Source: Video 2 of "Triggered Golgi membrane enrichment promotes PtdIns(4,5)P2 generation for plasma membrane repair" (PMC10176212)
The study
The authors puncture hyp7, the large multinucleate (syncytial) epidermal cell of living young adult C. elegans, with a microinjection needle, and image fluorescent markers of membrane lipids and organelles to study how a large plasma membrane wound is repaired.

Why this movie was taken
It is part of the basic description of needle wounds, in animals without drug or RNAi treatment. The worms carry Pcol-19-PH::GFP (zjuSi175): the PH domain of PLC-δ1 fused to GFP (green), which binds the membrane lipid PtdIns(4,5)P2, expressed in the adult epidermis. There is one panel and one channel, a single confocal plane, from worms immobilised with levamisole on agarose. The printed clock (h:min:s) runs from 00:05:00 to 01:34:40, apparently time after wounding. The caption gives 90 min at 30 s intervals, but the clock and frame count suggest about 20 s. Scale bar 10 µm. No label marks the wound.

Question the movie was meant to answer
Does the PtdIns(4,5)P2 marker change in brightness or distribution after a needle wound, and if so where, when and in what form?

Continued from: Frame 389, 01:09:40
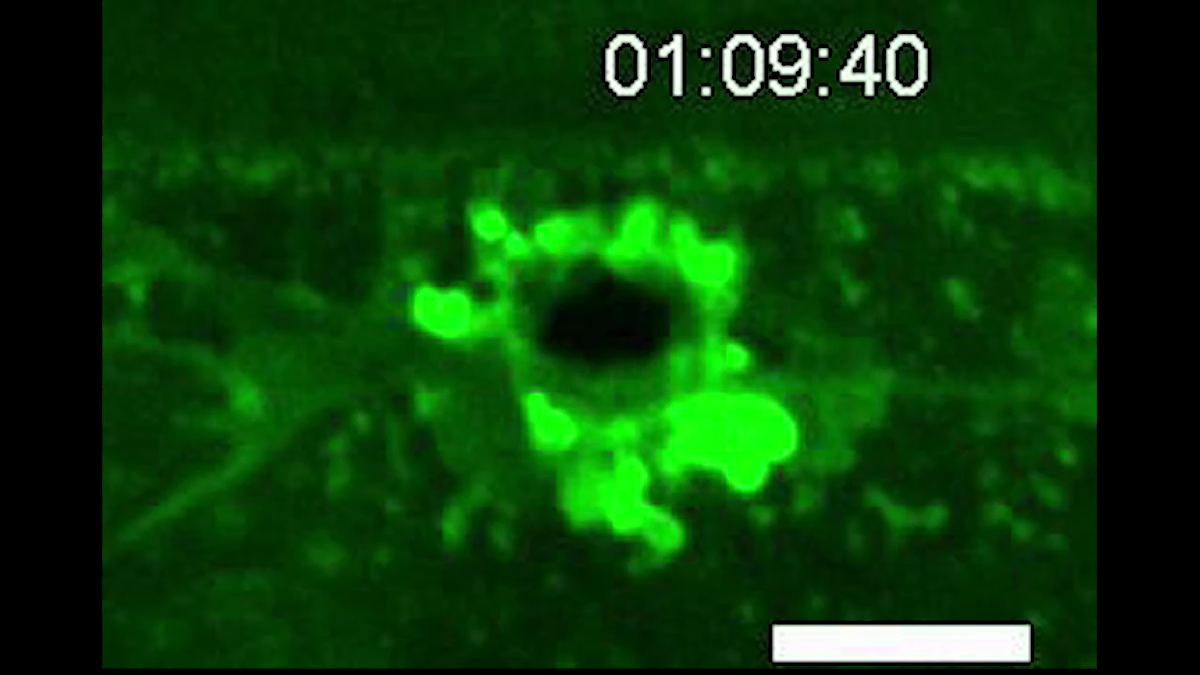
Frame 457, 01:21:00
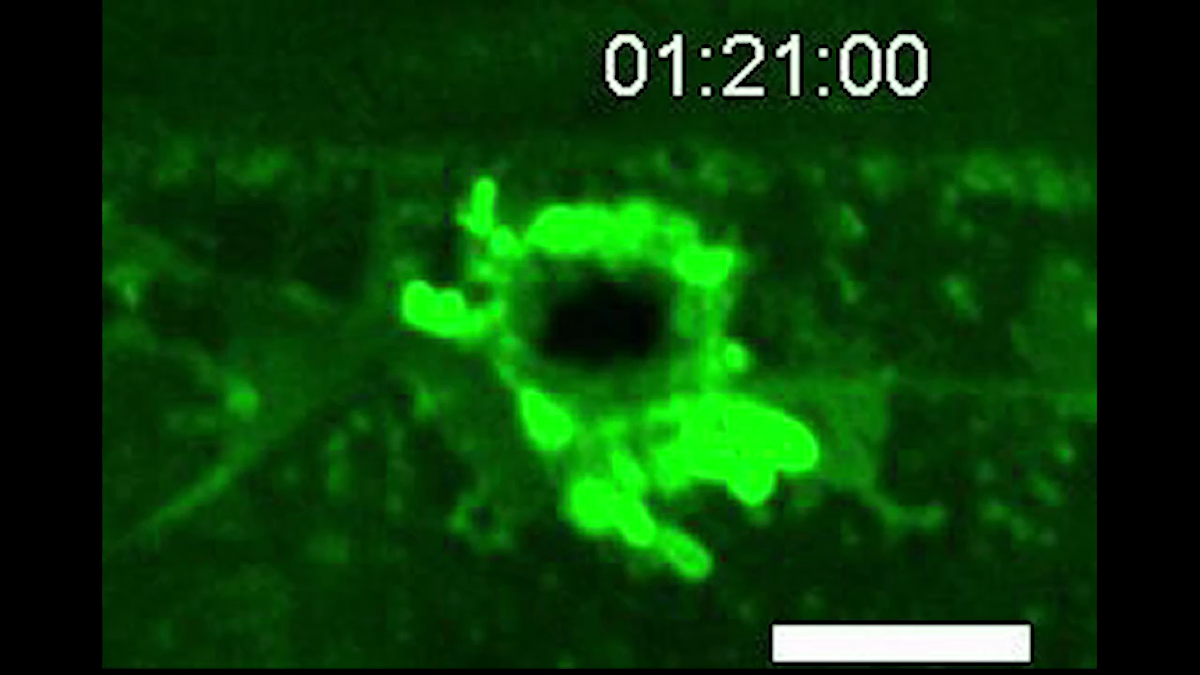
Hyp7 is drawing several of its PtdIns(4,5)P2-rich bodies into elongated forms that point away from the wound, while closure almost stops. At the formerly weak end, a round focus stretches from about 1:12 into a finger roughly 2 µm long, and a body farther out becomes a short rod. Across the wound, the chain's tip extends by about 1.3 µm, its mottled part condenses, and the lumpy mass lengthens outward by well under 1 µm. Nearly half of the tip's advance comes at about 1:12 to 1:13, when the imaged plane also shifts slightly. The rest builds gradually to 1:21 while nearby landmarks stay put, so refocusing cannot explain all of it. The changes fit tubules or folded sheets being extended, perhaps by membrane addition or cytoskeletal pull, neither of which is labelled.

On the side nearer the body edge, the beads enlarge and close up into a bar between about 1:12 and 1:17. This starts with the same small shift but continues after it, so the beads were probably packed neighbours rather than lasting fragments.

The gap loses only about 6% of its area, reaching about 4.8 by 3.2 µm by 1:17, and then holds, with the bright bodies again staying behind the dim margin. Distant puncta show no general brightening.

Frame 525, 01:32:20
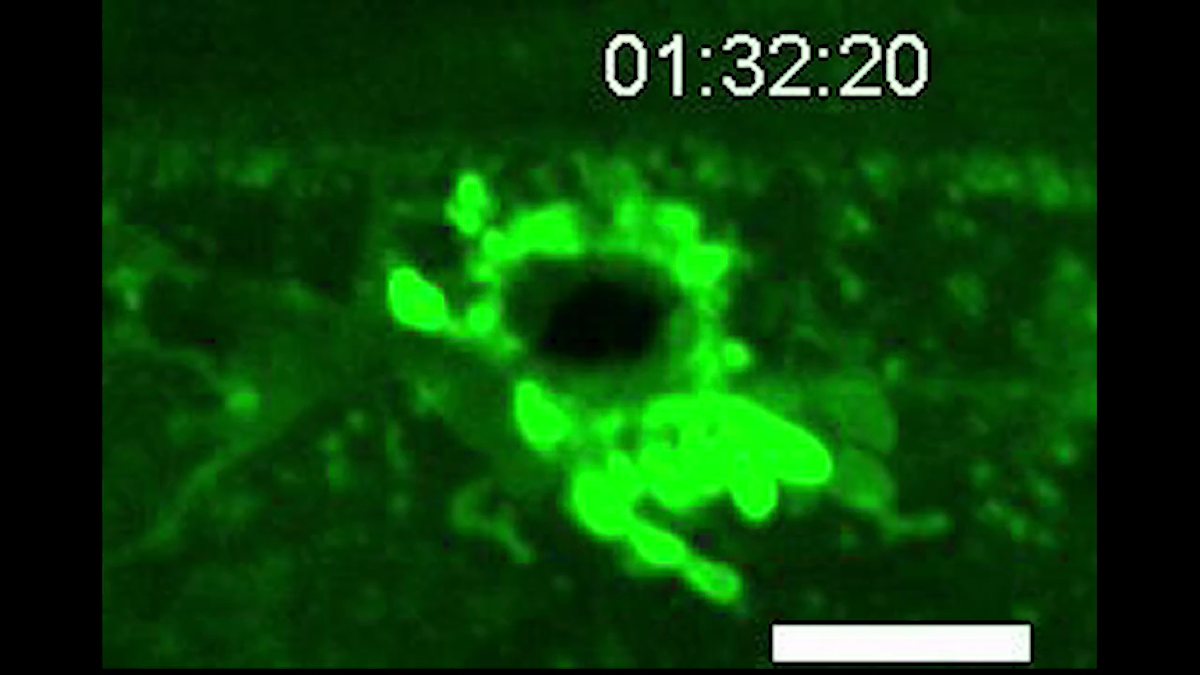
Hyp7 is still reshaping its PtdIns(4,5)P2-rich membrane store, but the gap holds at about 4.8 by 3.2 µm, so closure remains paused. The dim margin facing the body edge even darkens, perhaps because membrane or cytoplasm there thins or leaves the focal plane.

The bar thins in the middle from about 1:23 and divides by 1:27 into one larger piece and separate beads. A strip along its inner edge links them until about 1:30, then weakens. The division deepens steadily over about eight minutes, so it is better supported than the earlier abrupt splits, and it suggests the bar was a reversible cluster rather than a durable fusion. At the formerly weak end, the rod's inner part rounds into a separate bead, and the finger becomes two-lobed.

Across the wound, the chain's tip extends about 1 µm more, mostly by 1:28, and the mass spreads toward the chain. The faint patch beside the mass resolves into two rounded, outlined lobes, possibly thin membrane folds or large compartments. These opposite local changes argue against uniform bleaching, though slight tilt could contribute. Distant puncta show no general rise.

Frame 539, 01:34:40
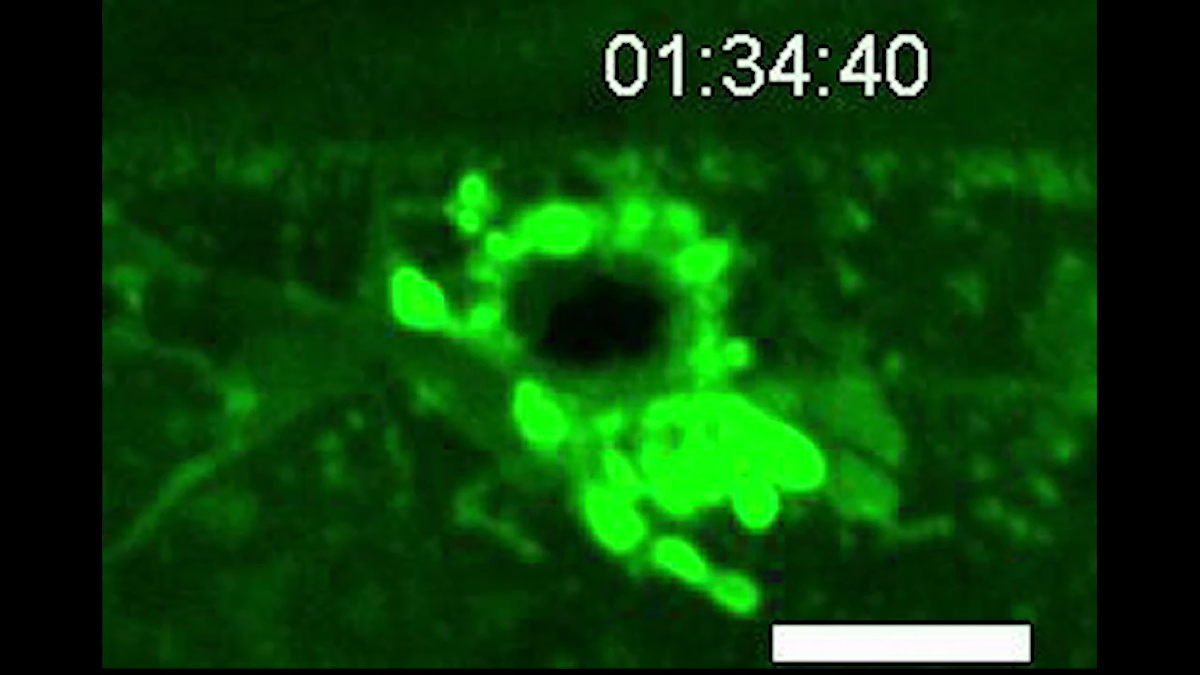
Hyp7 is still separating and rounding parts of its PtdIns(4,5)P2-rich membrane store, while the gap holds at about 4.8 by 3.2 µm. The chain breaks from its base between about 1:32:40 and 1:33:10. Its outer two-lobed piece stays intact, and its tip ends nearly 1 µm farther out, as if a thin neck had pinched or slipped out of this plane. Toward the body edge, the bar's remaining large piece and neighbouring beads become smoother and more distinct. Membrane scission is possible, but distant strands also sharpen, so a slight focus shift may exaggerate these separations.

Over the whole movie, the probe gathers locally from about 9 to 11 minutes after wounding and persists to the end as a lumpy collar of compact bodies, without matching enrichment elsewhere. Hyp7 has narrowed but not closed the gap in this plane by 95 minutes. The probe cannot tell added lipid from folded or delivered membrane.

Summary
Hyp7 is a syncytium, so it must repair a puncture with its own membrane and cortex. At 5 min, a probably wound-derived gap of about 8 by 6 µm had only a few PtdIns(4,5)P2-bearing patches near its edge. Over the next minutes, hyp7 gathered probe-bearing membrane into a broken collar, clear by 9 to 13 min, which condensed into bright bodies by about 20 min. These grew, mostly behind the edge, through about 37 min, then kept reshaping, with the largest mass on the side farther from the body edge. After about 70 min several extended away from the wound, and one chain separated near 93 min.

The gap lost about half its area by 28 min, mainly from the side farther from the body edge. It then shrank in slow steps to about 4.8 by 3.2 µm, roughly a quarter of its first area, by about 77 min, and held. Some early narrowing may be probe returning to intact membrane rather than closure. From about 27 min a dim margin usually advanced while the bright bodies stayed behind, so hyp7 probably closes with a thin edge, perhaps actin-driven, and keeps the bodies as reinforcement, stored membrane or damaged material. The movie cannot tell which.

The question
Yes: the marker brightens and redistributes at the wound. It rises from the first minutes recorded, forms a patchy collar by about 9 to 13 min and compact bodies by about 20 min, and persists to 94:40 as a lumpy, uneven collar with tubule-like extensions. Comparing 00:05:00 with 00:27:40 shows the gain; 01:09:40 and 01:34:40 show its persistence. Distant puncta show no matching rise, and in a companion recording of unwounded hyp7 similar puncta do not gather.

The movie answers clearly for place and form, and partly for timing and amount. There is no pre-wound or first-five-minute view, saturation hides later gains, and the imaged plane shifts near 45, 51, 54, 57, 65, 67, 72 and 93 min. The apparent dimming at 54 to 58 min is probably such a shift. One plane in one animal cannot separate lipid synthesis from folded or delivered membrane. In another wounded animal, a general membrane marker (myr::mKate2) also built up at the wound, so much of the rise is probably extra membrane.

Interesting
1. The gap narrows while the bright bodies mostly stay behind a dim margin (00:27:40 to 01:09:40). Closure and PtdIns(4,5)P2 accumulation may be separable. I am moderately sure of the pattern, less of its cause. Image actin and a general membrane marker together in z-stacks, then inhibit each process. Other needle wounds in hyp7 admit large dextran for up to 3 h but rarely by 6 h (PMC13762749), so this gap is plausibly still leaky; adding dextran in the same animal would test it.

2. Bodies extend outward, divide, and sometimes show dim centres (the chain, the bar, 01:34:40). They may be connected tubules or folded sheets. I am fairly sure of the gradual changes, such as the tip's extension and the bar's division from 1:23. I am unsure of the abrupt splits and rejoinings, which mostly coincide with plane shifts. Photobleach one body to test continuity, take z-stacks, and use correlative electron microscopy.

3. Distant puncta lose about a tenth of their contrast by 00:27:40 as the wound brightens. Hyp7 may redistribute membrane or probe, but signal in the unwounded recording also fades within 10 min, so bleaching is a simpler explanation; confidence is low. Photoconvert distant probe, and compare a probe unable to bind PtdIns(4,5)P2.

